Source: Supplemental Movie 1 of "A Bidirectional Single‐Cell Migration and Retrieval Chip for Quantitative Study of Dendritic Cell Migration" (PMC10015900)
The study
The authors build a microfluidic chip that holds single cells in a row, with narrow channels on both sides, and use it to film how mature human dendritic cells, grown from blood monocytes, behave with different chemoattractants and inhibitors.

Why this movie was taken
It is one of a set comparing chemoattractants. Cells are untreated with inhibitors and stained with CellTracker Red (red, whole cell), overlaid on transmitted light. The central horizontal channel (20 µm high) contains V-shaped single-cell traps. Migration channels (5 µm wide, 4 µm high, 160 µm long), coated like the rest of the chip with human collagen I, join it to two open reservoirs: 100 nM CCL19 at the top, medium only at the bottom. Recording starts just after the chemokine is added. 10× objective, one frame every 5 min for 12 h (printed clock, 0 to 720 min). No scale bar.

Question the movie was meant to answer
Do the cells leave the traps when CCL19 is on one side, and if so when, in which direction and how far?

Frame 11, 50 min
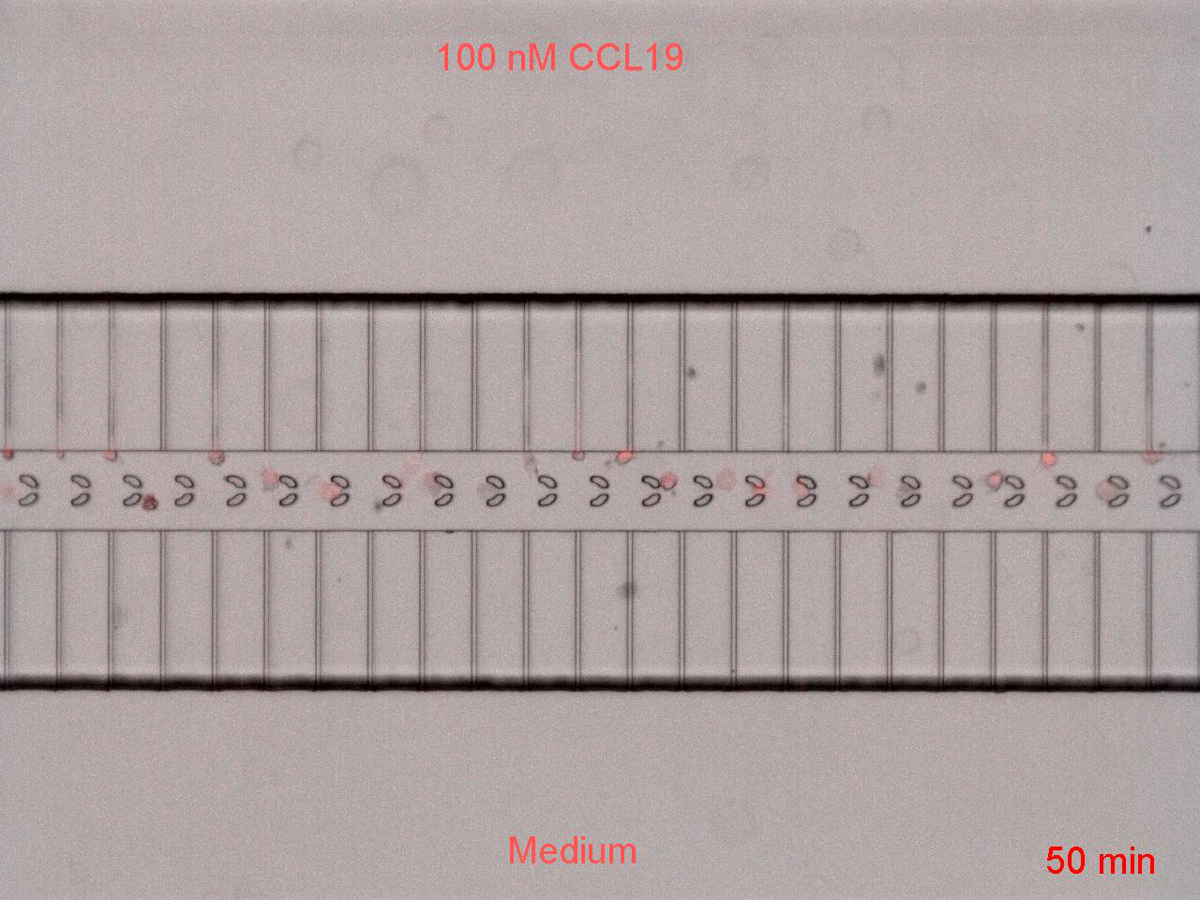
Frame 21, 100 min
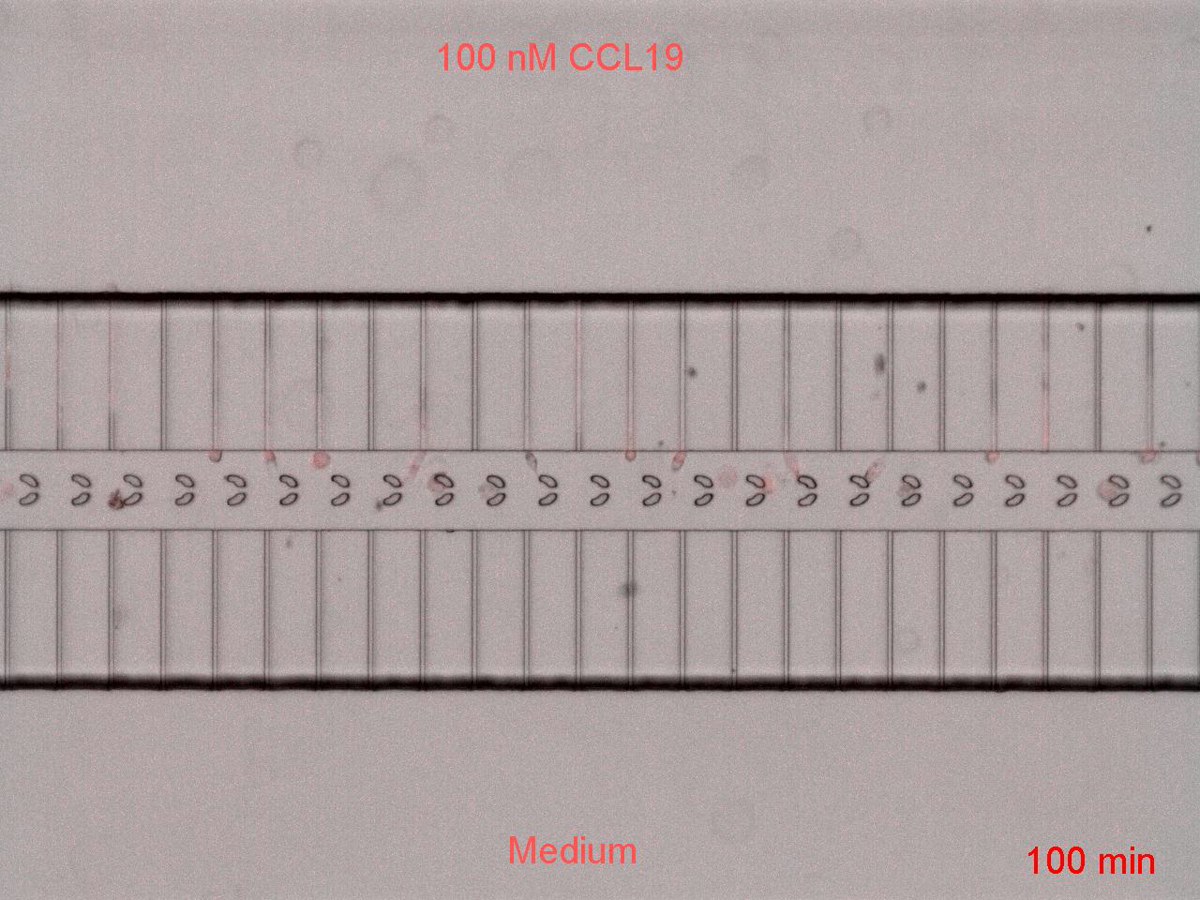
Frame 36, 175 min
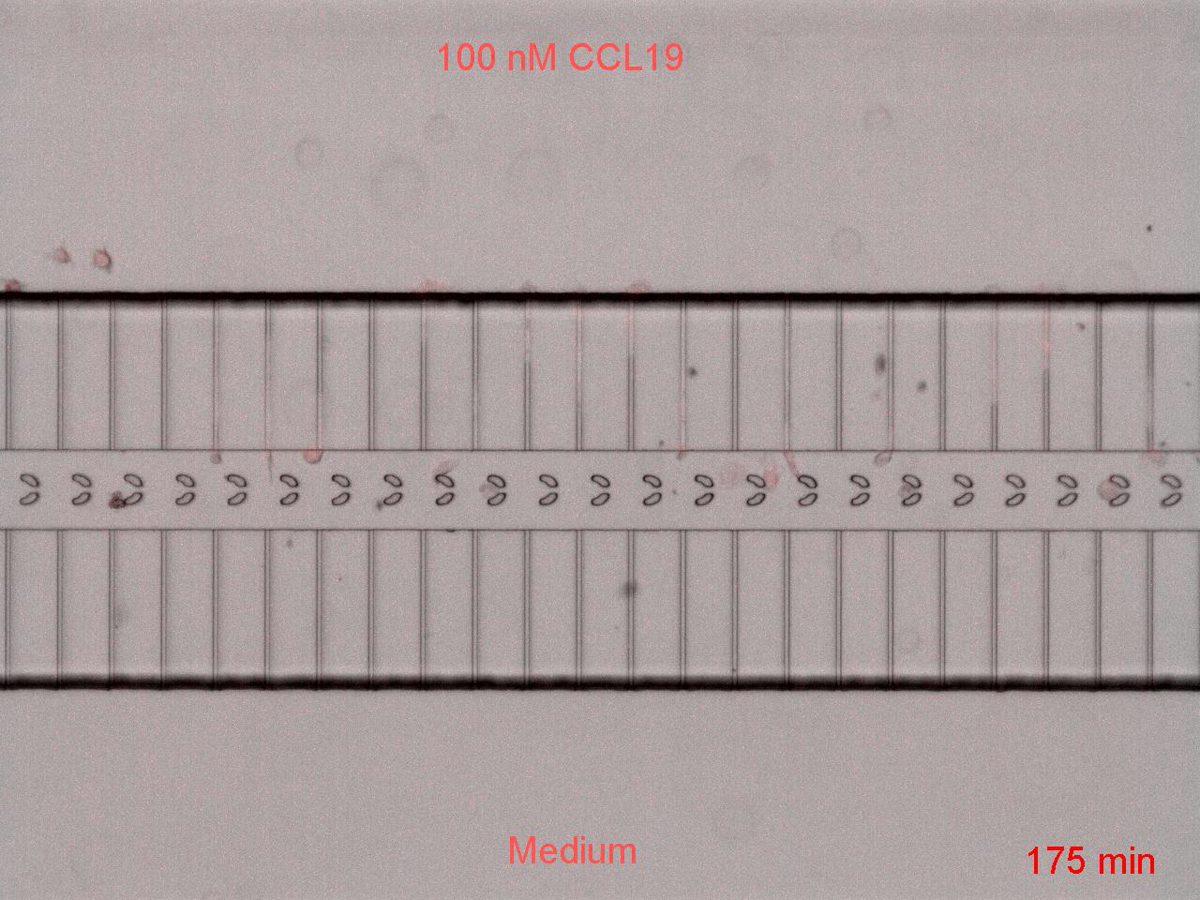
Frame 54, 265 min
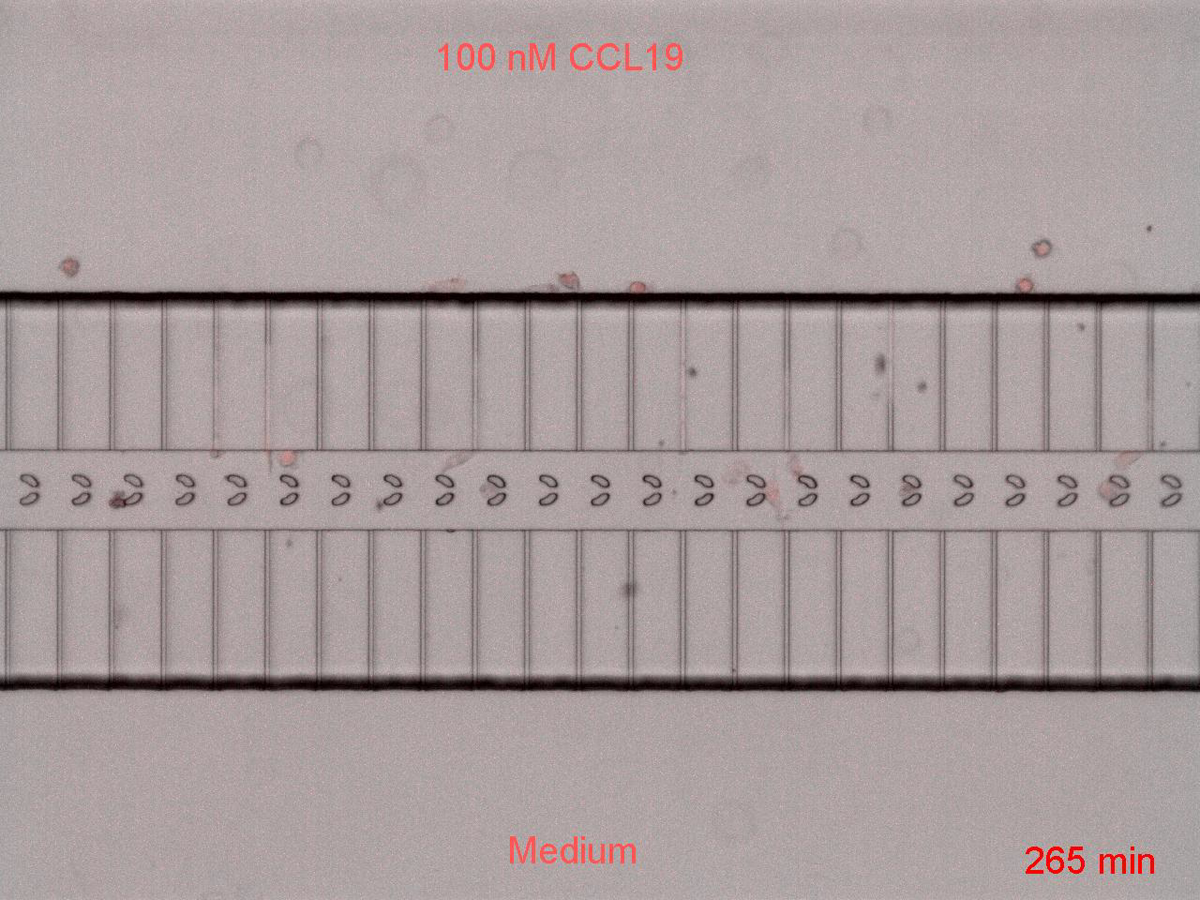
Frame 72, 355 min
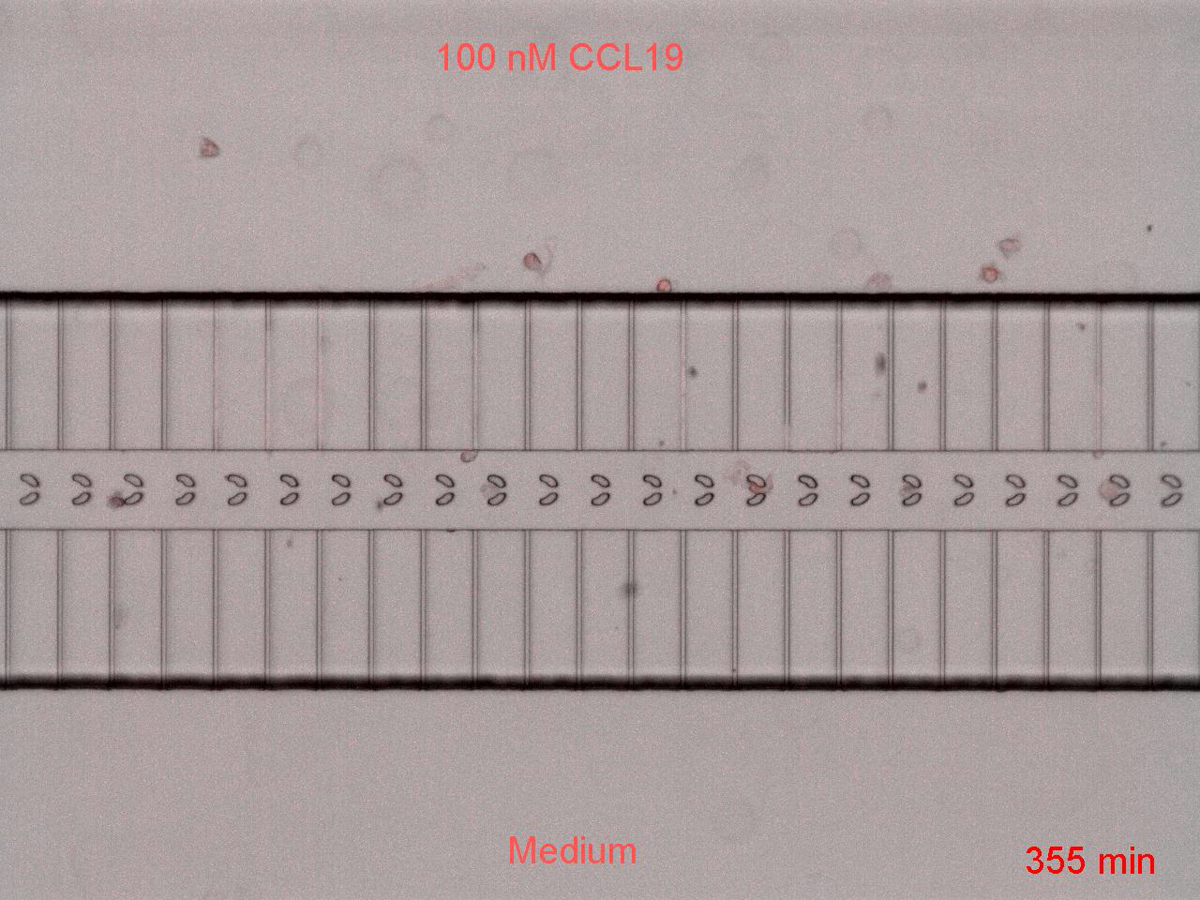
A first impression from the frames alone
Delayed cells seem to switch from a flat, stretched state to a compact one before committing to a channel. Several mid-row cells lie flat, pale and stretched in the central channel for hours, some already touching a mouth. They then become compact and sharply outlined at or near a mouth before the body goes in. The stretched cell nearer the early-entry end is round at a mouth by frames 72-75 and inside by about frame 99. One of the neighbouring pair retracts to a compact body at its trap at frame 72, elongates, sits rounded at a mouth by frame 87 and is inside by about frame 102. The second is pale and spread until the 400s of minutes, compact at a mouth around frames 99-112, and gone by frames 124-126. The wall-creeping cell also passes from flattened to a small rounded bulge near frame 75 before entering. The repeated order suggests that commitment may need loss of spread adhesion or a rise in cortical contractility, as well as passage of the nucleus. In other systems confinement and high contractility favour amoeboid movement, so a switch from adhesive to amoeboid behaviour is a plausible inference.

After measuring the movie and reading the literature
Slow cells become compact at channel mouths
Three of four named slow dendritic cells changed from flat to compact at a narrow channel, but the order of rounding and front entry is clear in only one of them, and the compact body probably just holds the nucleus waiting outside.

The tests that would settle cause, a nuclear dye plus adhesion or myosin markers in these same cells, cannot be run. The test of order could be run, and it is mixed.

Mature dendritic cells in this chip must squeeze into 5 x 4 µm channels to reach CCL19. The first reader saw late cells lie flat, turn compact at a mouth, then enter, and suggested that losing their spread, adhesive state is a step before commitment.

The shape change is real in 3 of the 4 named cells. At x=474 the outside body shrank from 227 to 139 px between frames 69 and 73 while darkening; at x=788 it halved in one frame, 84 to 85; at x=735 it shrank gradually over more than 20 frames. The fourth, creeping along the wall, drained in as a flat strip with one late bulge.

In these three cells the channel beside the mouth was occupied in all 58 compact frames, so front and ball coexist. Which came first is clear only at x=474, where the front led by 21-40 frames. Across 13 mouths and six thresholds the front led in 4-7 cells and compaction in 0-5. With CXCL12 and C5a it was 3 front first, 2 together, 3 compact first, and some cells there were compact before they touched a mouth. I therefore withdraw any rule that rounding follows front entry.

Is compaction needed? A strict cut-off finds 4 of 13 cells without it, a lenient one finds 1, the poorly measured wall-creeper, so this stays open. It is not enough: x=319 was compact at a mouth for many frames and backed away several times before entering, and a nuclear-dye cell from the same paper stayed a ball for 15 frames without entering.

That nuclear-dye cell suggests what the ball is. The outside body grew and shrank with the share of the nucleus outside (Spearman 0.87, one cell). I infer that the balls in the main movie are nucleus-holding bodies waiting to fit, probability about 0.6.

The source paper times this entry step, including for this condition (Figs 2h, 3c, 3h), links it to deformability, and shows that wider openings remove most of the delay (Fig. S5). It does not plot shape. The nearest opened paper, PMC4796365, already shows dendritic cells passing front first with the nucleus limiting; PMC6474329 shows that mature cells need myosin II in tight spaces.

What is left is one well-resolved cell, and perhaps one more by eye, that kept a front in the channel for long before its body collapsed. An adhesive-to-amoeboid gate is neither shown nor fully excluded.

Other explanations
1. Adhesive-to-amoeboid switch required before commitment: about 0.15. For: abrupt compaction in x=474 and x=788; some cells compact first (2 of 9 at the middle setting; up to 5 of 12), and at the lenient setting 12 of 13 cells have a compact stage, so necessity is not excluded. Against: at x=474 the front was in long before; compact was not sufficient in x=319 (compact from about frame 21, backed out near 32, 41-42 and 48-57, entered near 70) or in the stuck Hoechst cell.
2. Rear release or contraction after the front anchors, alongside nuclear delay: about 0.5 as a contributor (overlaps with the main reading). Needs myosin or adhesion reporters; not testable here.
3. Some cells are simply compact on arrival, with no switch: shown for CXCL12 x=126 and C5a x=345; not the case for x=474, 788, 735.
4. Focus, bleaching or display artefact: <0.05; trap outlines keep contrast while cell area changes.
5. Dying cell: <0.05 for the three named cells, which then move up the channel.

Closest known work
PMC4796365 (opened; nearest): dendritic cells in constrictions; the front passes before the nucleus, and some cells engage the nucleus and do not pass; nuclear deformation by perinuclear Arp2/3 actin limits passage. Same: front first, nucleus last, stalls. Differs: cells inside fibronectin-coated channels, not flat cells at an entrance; no flat-to-compact change in the passages read.
PMC6474329 (opened): mature dendritic cells need myosin II mainly in narrow channels and small gaps. Differs: no spread-to-round sequence in the passages read.
PMC10015900 (source, opened): same cells; long entry times attributed to deformability.
PMC3777879 (abstract only): T cells without myosin IIA push cytoplasm through but the nucleus lags.
PMC5936769 (abstract only): mature dendritic cells essentially already use ROCK-dependent amoeboid mode.
Left as new: the description of the body's shape change at the mouth in three cells, one of them long after front entry.

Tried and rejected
Main revision: my first draft said rounding follows front entry. The threshold test and the CXCL12/C5a onsets do not support that as a rule, so it is withdrawn except for x=474. The claim that several cells enter without a compact stage is also weakened, because it depends on the darkness cut-off.
Red channel for shape: too faded and blocky. First channel window included reservoir; recomputed. A script failed and was fixed. CXCL12 x=855 unreliable. Mouths x=214, 266, 685 left out as long-occupied; x=112 not traced. Nine literature searches gave no paper on rounding as a precondition for dendritic cell channel entry; only titles and abstracts are searched.

